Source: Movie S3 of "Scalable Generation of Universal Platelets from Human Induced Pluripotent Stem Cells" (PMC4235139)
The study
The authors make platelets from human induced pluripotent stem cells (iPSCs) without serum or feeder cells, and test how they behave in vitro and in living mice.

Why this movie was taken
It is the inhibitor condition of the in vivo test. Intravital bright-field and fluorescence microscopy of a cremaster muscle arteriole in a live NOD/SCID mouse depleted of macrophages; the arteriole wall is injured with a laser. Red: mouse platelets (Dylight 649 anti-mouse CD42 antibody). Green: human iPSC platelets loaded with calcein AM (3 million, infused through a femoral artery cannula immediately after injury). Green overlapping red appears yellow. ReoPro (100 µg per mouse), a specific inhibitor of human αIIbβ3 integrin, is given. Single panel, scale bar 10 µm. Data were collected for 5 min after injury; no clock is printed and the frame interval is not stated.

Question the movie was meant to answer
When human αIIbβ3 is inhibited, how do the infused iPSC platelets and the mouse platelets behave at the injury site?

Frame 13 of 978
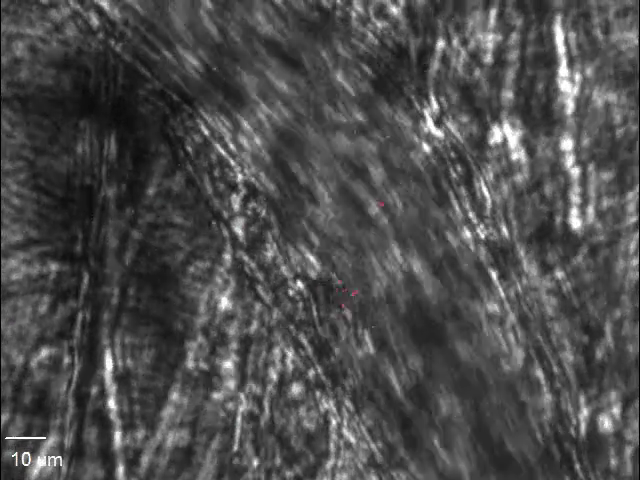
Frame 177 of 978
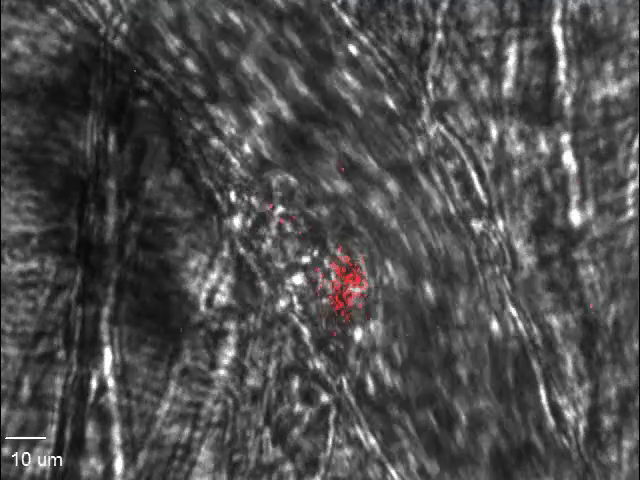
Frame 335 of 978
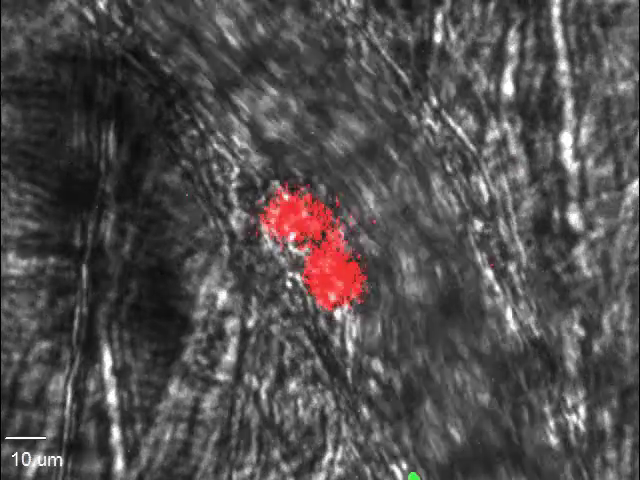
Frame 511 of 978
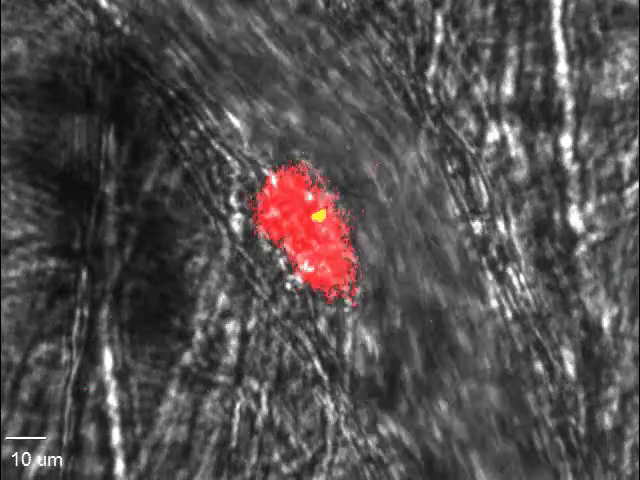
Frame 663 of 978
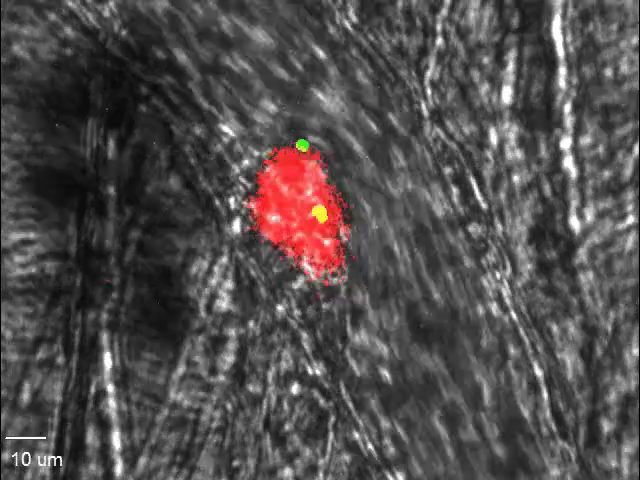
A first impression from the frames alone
Lasting human capture occurs in a sheltered notch, while holds on exposed faces fail. Frames: when first held (frame 363) the human body lies near the saddle between the two lobes, on the lee side of the upstream lobe, and mouse platelets are filling that waist. The body near frames 213-221 also slowed toward this waist. By contrast, the holds on the exposed flank (about 597-611) and upstream tip (about 657-677) were lost. Known: a recess behind a protrusion can have lower shear and longer contact times. Inference: local geometry may substitute for αIIbβ3 by letting weak tethers last until mouse platelets enclose the cell. This would be a shape-dependent, integrin-independent route into a thrombus.

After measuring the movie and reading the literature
One human platelet stays, without clear shelter
In one clot in one mouse given a drug that blocks the main human platelet adhesion receptor, one of three human platelets that stopped on the clot stayed, and outline measurements do not show that it was better sheltered from blood flow than the two that were lost.

The tests that would settle this idea cannot be run here: there is one ReoPro movie, one clot, three held human platelets, and no measure of local shear or of receptor blockade. The one test that could be run, upstream cover, came out against it.

Under ReoPro most human platelets sped past. One of three that stopped on the clot stayed. It was absent at frame 337, fixed from 339, tracked to 751 and seen again at the same place to 977. Two others left: flank, 597-611, and upstream tip, 657-675. The first reader proposed that the survivor sat in a sheltered notch, so that shape stood in for the blocked integrin.

It was near a saddle, but the dip was by then only 6-9 px (1.5-2 um), about half the body's width. Upstream clot did not stand out beyond it (-3 to -8 px). The lost flank body had more upstream cover (+2 to +25 px) at five of five flow angles. Two bodies at the earlier, deeper gap also left. In the reader's favour, the survivor had more clot around it, and clot rising just downstream, which the flank body lacked. It was partly cupped from downstream, not covered from upstream.

Enclosure was also misread. With tissue motion removed, the clot edge stayed within about 7 px of the arrest line while the body moved about 20 px, or 5 um, inward. It was drawn in, or shifted in projection; depth was not measured.

I then asked whether an advancing edge explains retention. At capture the local edge advanced 11 px, but the whole lumen and upstream face advanced by a median of 8 px (83rd percentile), so the site was not special. At the two lost sites the edge had retreated more than most faces (2nd to 14th percentile), though not further as the flank body left. Clot phase, site and time cannot be separated in three events.

In the no-drug movie a body stayed at an exposed upstream tip, and another near the waist. Exposure does not prevent holding when the integrin works.

Fig 6C of the source paper shows this very platelet in its +ReoPro panel, and Fig 6D plots about two residual platelets per thrombus. The passages read do not discuss clot shape or dwell. Flow geometry steering aggregation is known in vitro, and reviewed receptor physics does not favour low shear replacing the integrin.

Conclusion: one real case of residual binding, cause untested. The sheltered-notch route is not supported.

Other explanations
1. Sheltered notch replaces the integrin (original): about 8%. For: shallow saddle, higher clot fill, downstream cup, slowed body in the early gap. Against: body stood proud of upstream clot; lost flank body had more upstream cover at 5 of 5 angles; 2 bodies at the deeper gap left; the control holds a body at an exposed tip.
2. Growth-phase or advancing-edge capture as the specific cause: about 15%. For: timing; edge retreat at both lost sites. Against: the advance at capture was clot-wide, not local; n = 3.
3. Projection, body above or below the clot and never inside: about 7%. For: single plane, 2D overlay. Against: long arrest at the edge and steady inward motion with green-to-yellow shift. The depth position is not measured.
4. Tissue drift or display artefact: under 5%. Registered horizontal drift was 0-3 px against about 20 px inward motion. Colours are thresholded and saturated, so intensities were not used as amounts.
5. Movie mix-up: set aside. Fig 6C '+' iPS panel shows this field and body; the '-' panel matches mmc3.
Differences between cells in receptor number, activation or drug binding belong to the best account and cannot be separated here.

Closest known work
PMC4235139 (source, opened): same body and residual binding; no geometry or dwell analysis.
PMC3806794 (opened), nearest on geometry: platelets aggregate in the deceleration zone downstream of a micro-contraction, with recirculation once the aggregate is large. Same: local flow geometry steers accumulation. Differs: in vitro, whole aggregates, and no integrin-replacement shown in the passages read.
PMC11083691 (opened): review; alphaIIbbeta3-fibrinogen binding is efficient at low shear, GPIb-VWF is reversible and more efficient at higher shear. This runs against low shear replacing the integrin.
PMC4627739 (opened): modelled thrombus shape, with platelets moved along and within the thrombus by flow; no single-cell capture.
PMC5576334 (opened): platelets with defective beta3 signalling, transfused, form unstable thrombi that detach; different defect and vessel.
Lu et al. 2011 (hESC platelets) was not found and not opened.
Left as new: only an anecdote, one platelet drawn about 5 um inward under ReoPro.

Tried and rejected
Signed distance to clot and hull, local fill, upstream and downstream protrusion, five flow angles, dip depth over time, contact inventory, first-contact measures in the no-drug movie, registered body motion. An earlier reading, that the capture site sat on a specially advancing edge, was tested against all faces and weakened: 83rd percentile, with a clot-wide median advance of 8 px. Single-frame dip depth is noisy (7.8 px at 291 between values of 30 and 31). Control tracks swap between neighbouring bodies, so their dwell times were not used. Local shear was not measured: free bodies mostly appear in one kept frame. Only every second frame was kept, so very short contacts may be missed. No clock is printed in this movie. Ten literature searches found no single-platelet capture in a thrombus notch under integrin blockade.

